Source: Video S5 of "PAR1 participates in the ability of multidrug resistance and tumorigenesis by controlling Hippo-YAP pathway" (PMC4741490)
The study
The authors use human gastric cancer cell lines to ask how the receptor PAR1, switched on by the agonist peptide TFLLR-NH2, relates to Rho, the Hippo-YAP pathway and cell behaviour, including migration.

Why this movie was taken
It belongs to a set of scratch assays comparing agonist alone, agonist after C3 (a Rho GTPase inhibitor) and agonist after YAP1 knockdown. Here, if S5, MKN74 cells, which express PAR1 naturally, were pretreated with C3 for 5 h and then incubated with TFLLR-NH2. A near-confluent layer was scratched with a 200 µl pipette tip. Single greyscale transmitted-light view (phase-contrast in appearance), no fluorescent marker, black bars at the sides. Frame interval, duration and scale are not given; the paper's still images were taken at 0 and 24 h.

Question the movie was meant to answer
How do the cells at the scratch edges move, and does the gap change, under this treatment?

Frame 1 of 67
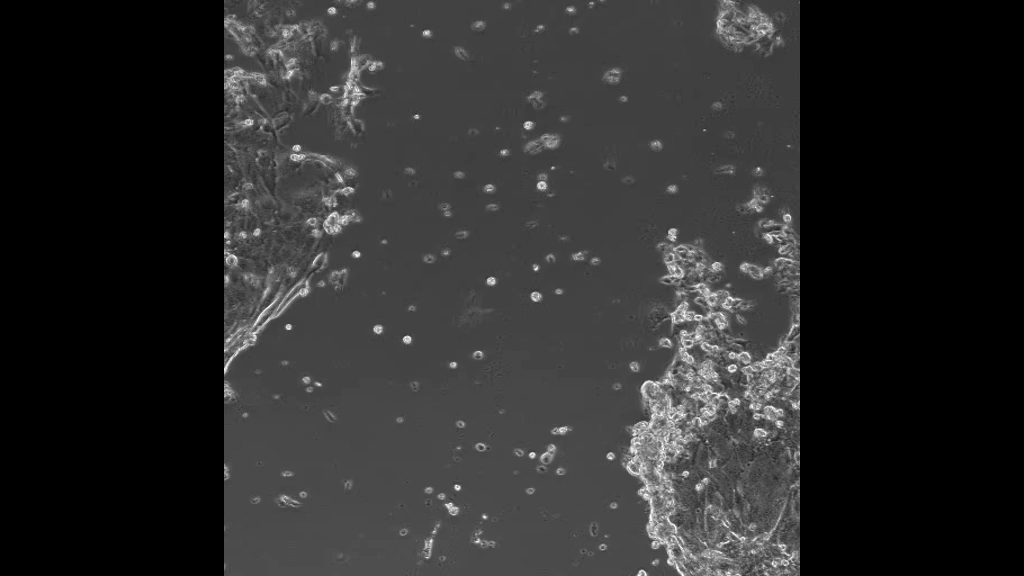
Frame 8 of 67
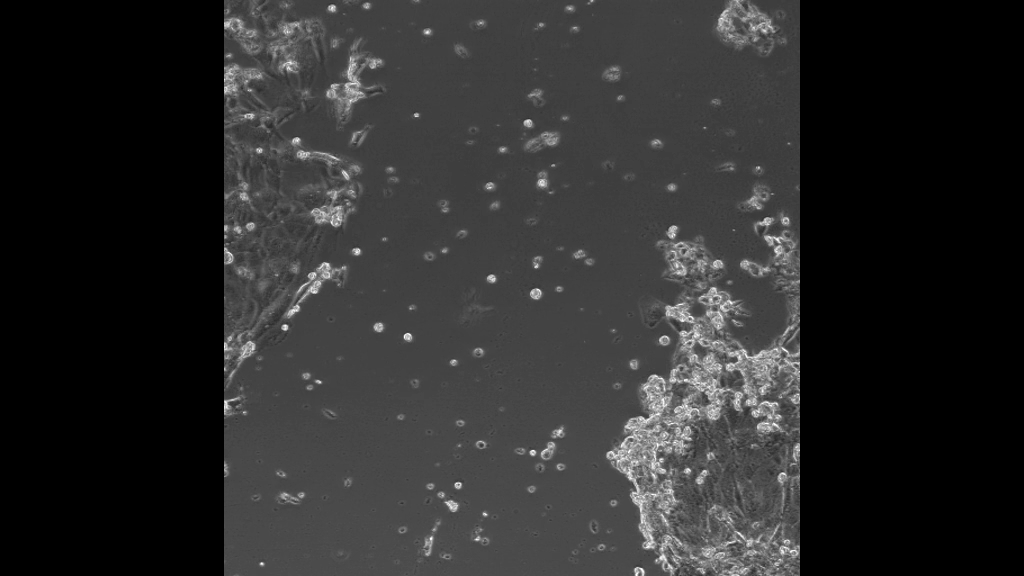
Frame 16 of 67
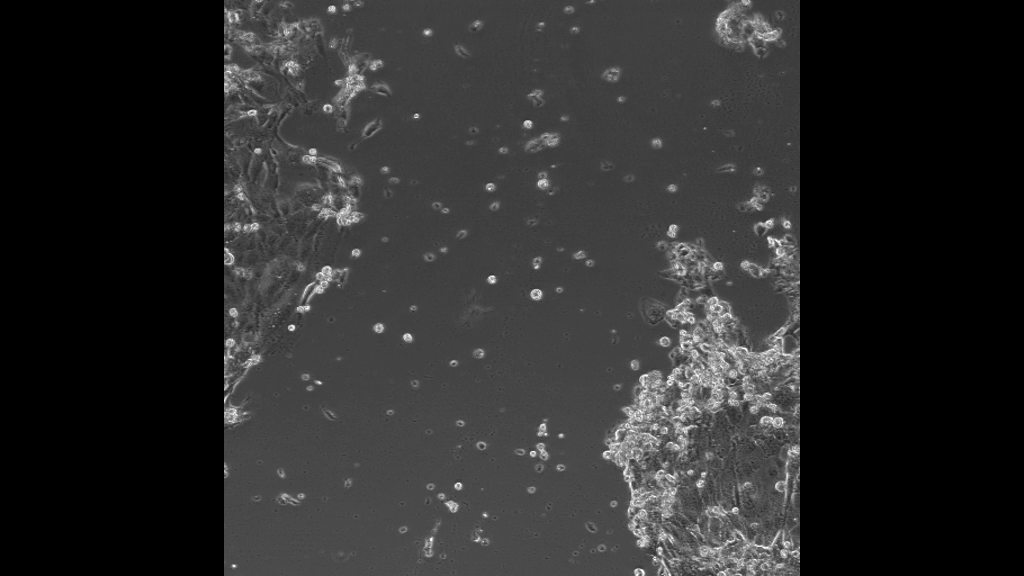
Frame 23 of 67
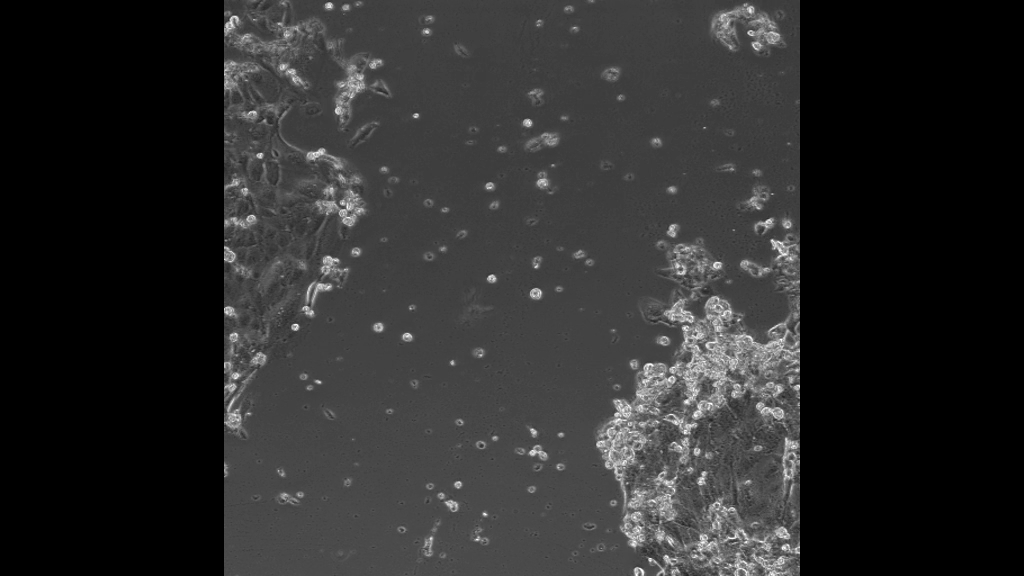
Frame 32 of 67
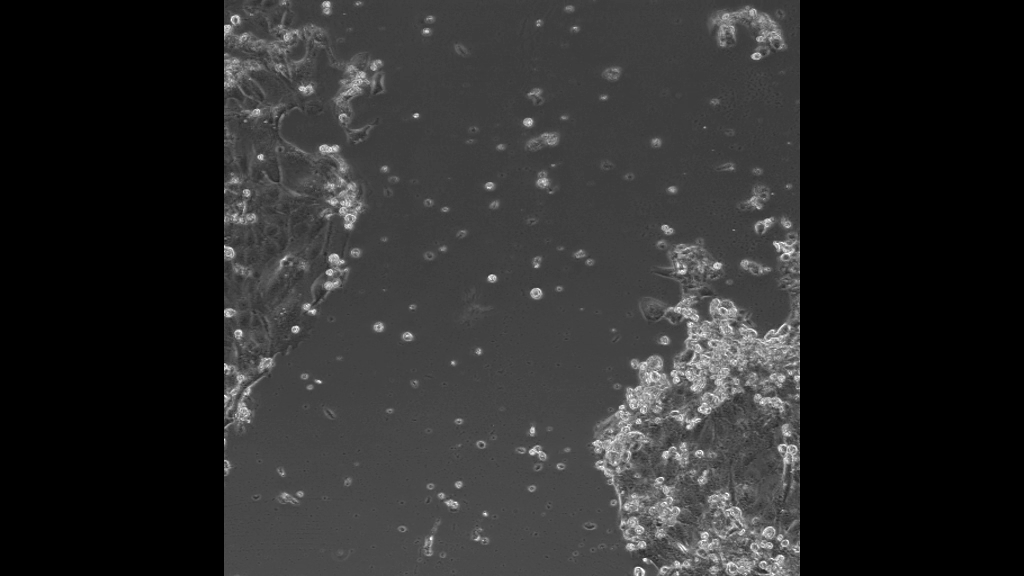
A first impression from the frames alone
The same stretch of left margin is folded twice: strands flatten out by about frame 32, then paired ridges reappear at nearly the same place at frame 43 and flatten again. Seen: paired bright strands lie along this border in frames 1-23 and shorten into the sheet by about frame 32. A thin edge spreads there, becomes a smooth concave arc by frames 36-41, and two parallel bright ridges appear at nearly the same place by frame 43. They buckle through frame 51 and fade by frames 56-58. The notes treat the first strands and the later peel as separate events. Inference: this may be a mechanically weak site, such as substrate stripped of matrix by the tip, or a fold whose cells keep stronger contractility or poor grip. The margin would then go through respreading, overload, peeling and renewed adhesion. A slow contractile oscillation is another possibility, but two episodes cannot establish a period.

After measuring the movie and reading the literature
Flattened scratch edge peels and folds again
In one movie, the folded edge of a scratched cancer-cell sheet flattened and spread, then came loose beside the old fold, drew back step by step along the edge, folded again and spread once more.

Scratching a cell sheet can ruck up its edge, and the rucked edge later spreads. Here one stretch of the left margin does so, then comes loose and folds again. The first reader saw this correctly. It is one event in one movie, and its cause is untested: nothing in the movie measures force, adhesion or matrix.

At frame 1 bright strands cover 82% of the stretch measured. They fan out as the sheet spreads. A lower-middle part clears within about five frames, while a loop nearer the top lasts to about frame 28.

The second episode is a travelling release. From about frame 33 the thin edge beside the old loop draws back, leaves pointed tails and forms a smooth concave arc between cell clusters. Half of the drop is reached at frame 35 at s 60-66, 37 at s 72-84, 42 at s 96 and 43 at s 102-120. The last step is sudden and local, so it is not a splice or focus jump. Two ridges about 10 px apart appear. The outer edge near a long-fixed triangular cell does not draw back, but some inward movement occurs beyond that cell, so it is not a clean stop. The ridges buckle and fade by about frame 58. The edge then advances again, past its former limit in the lower part and short of it at s 108-114.

Was this a weak spot at the old fold? The evidence is mixed. For it, two rounded cells from the end of the first loop appear to ride on the peeling edge, and the one flagged retraction in S6 lies where a double ridge was at the start. Against it, the peel starts where the fold cleared earliest and the long-lasting loop goes last. Since the first fold covered nearly the whole border, overlap is not shown to exceed chance, though that test is weak. The first fold predates the movie, so no oscillation can be inferred.

Both other MKN74 movies show later edge retraction, without C3 or with YAP1 knockdown, but neither shows a second sharp double ridge. One movie per condition cannot settle whether C3 matters.

The passages and figures of the paper that I opened do not show it. The nearest paper opened shows recoil of an epithelial sheet after its edge is cut by enzyme. What remains new is a spontaneous, travelling release and refolding. The best reading is ordinary: a tensed, weakly stuck new margin lets go between anchors and sticks again.

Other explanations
Likelihoods are judgements; 1 and 2 may also add to the best reading.
1. Substrate stripped by the tip as the main cause, about 15%. Against: margin at s below 50 advances without peeling, and the peeled place is largely re-covered. For: patchy damage cannot be seen in phase contrast. Untested: matrix staining.
2. Lasting contractility or poor grip of the first-fold cells as the main cause, about 15%. For: 2 of 2 marker cells link loop and second fold, and the S6 retraction lies at an early ridge. Against: the start is outside the remnant. Untested: contractility inhibition.
3. Slow contractile oscillation, below 5%. The first fold already exists at frame 1, so only 1 folding event is recorded and no period can be claimed.
4. C3-specific effect, about 5%. Retractions also occur in S4 without C3 and in S6 with YAP1 siRNA; with one movie per condition rates cannot be compared, and the sharp double ridge was seen only here.
5. Focus, splice, drift or display artefact, below 2%. The change is local and shifts are small.
Separate question: the second fold contains different cells from the first. About 20%; nuclei were not tracked through it.

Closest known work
Nearest opened: PMC3167843. An epithelial sheet retracts over many cell diameters when cells at its edge are cleaved off by enzyme, showing sheet tension. Same: recoil of a free edge. Differs: imposed release and no fold in the passages read. What is left as new: one spontaneous, travelling release on an already flattened scratch fold, followed by refolding and re-spreading.
PMC4309897 (opened): gap edges over non-adherent ground contract, with occasional fluctuation of closure. Differs: designed patches, suspended cells.
PMC8230121 (opened): keratinocyte wound edge retracts with integrin relocalisation. Differs: infection-driven.
PMC3795020 (opened): Rho proteins in corneal wound closure; no folding in the passages read.
PMC8064576 (opened): scratch against barrier removal; no folding in the passages read.
PMC4167701 (abstract only): local lamellipodial advance and retraction cycles in single fibroblasts.
PMC12527913 (abstract only): concave edges move in a purse-string-like way.
No paper on a scratch fold that flattens and re-forms was found, but searches covered titles and abstracts only.

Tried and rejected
Whole-frame artefact at frame 43: rejected, the change is local. Special co-location: not shown (fractions 0.21-0.44), but the test is weak and is not proof of absence. Recoil of the sheet interior: not seen between frames 42 and 43, with some unreliable blocks. My earlier statement that the peel stopped at the triangular cell is narrowed: the outer edge does not draw back there, but brightening and inward movement occur beyond it. A small inland hole at frames 38-42, gone at 43, is a single case and was not pursued. Automatic edge tracing is spoiled by debris at s 46-62 and 132-146 in a check and reads too far out at s 110-120 before frame 43 in a check. S4 has repeated frames and was reduced to 66 distinct ones.

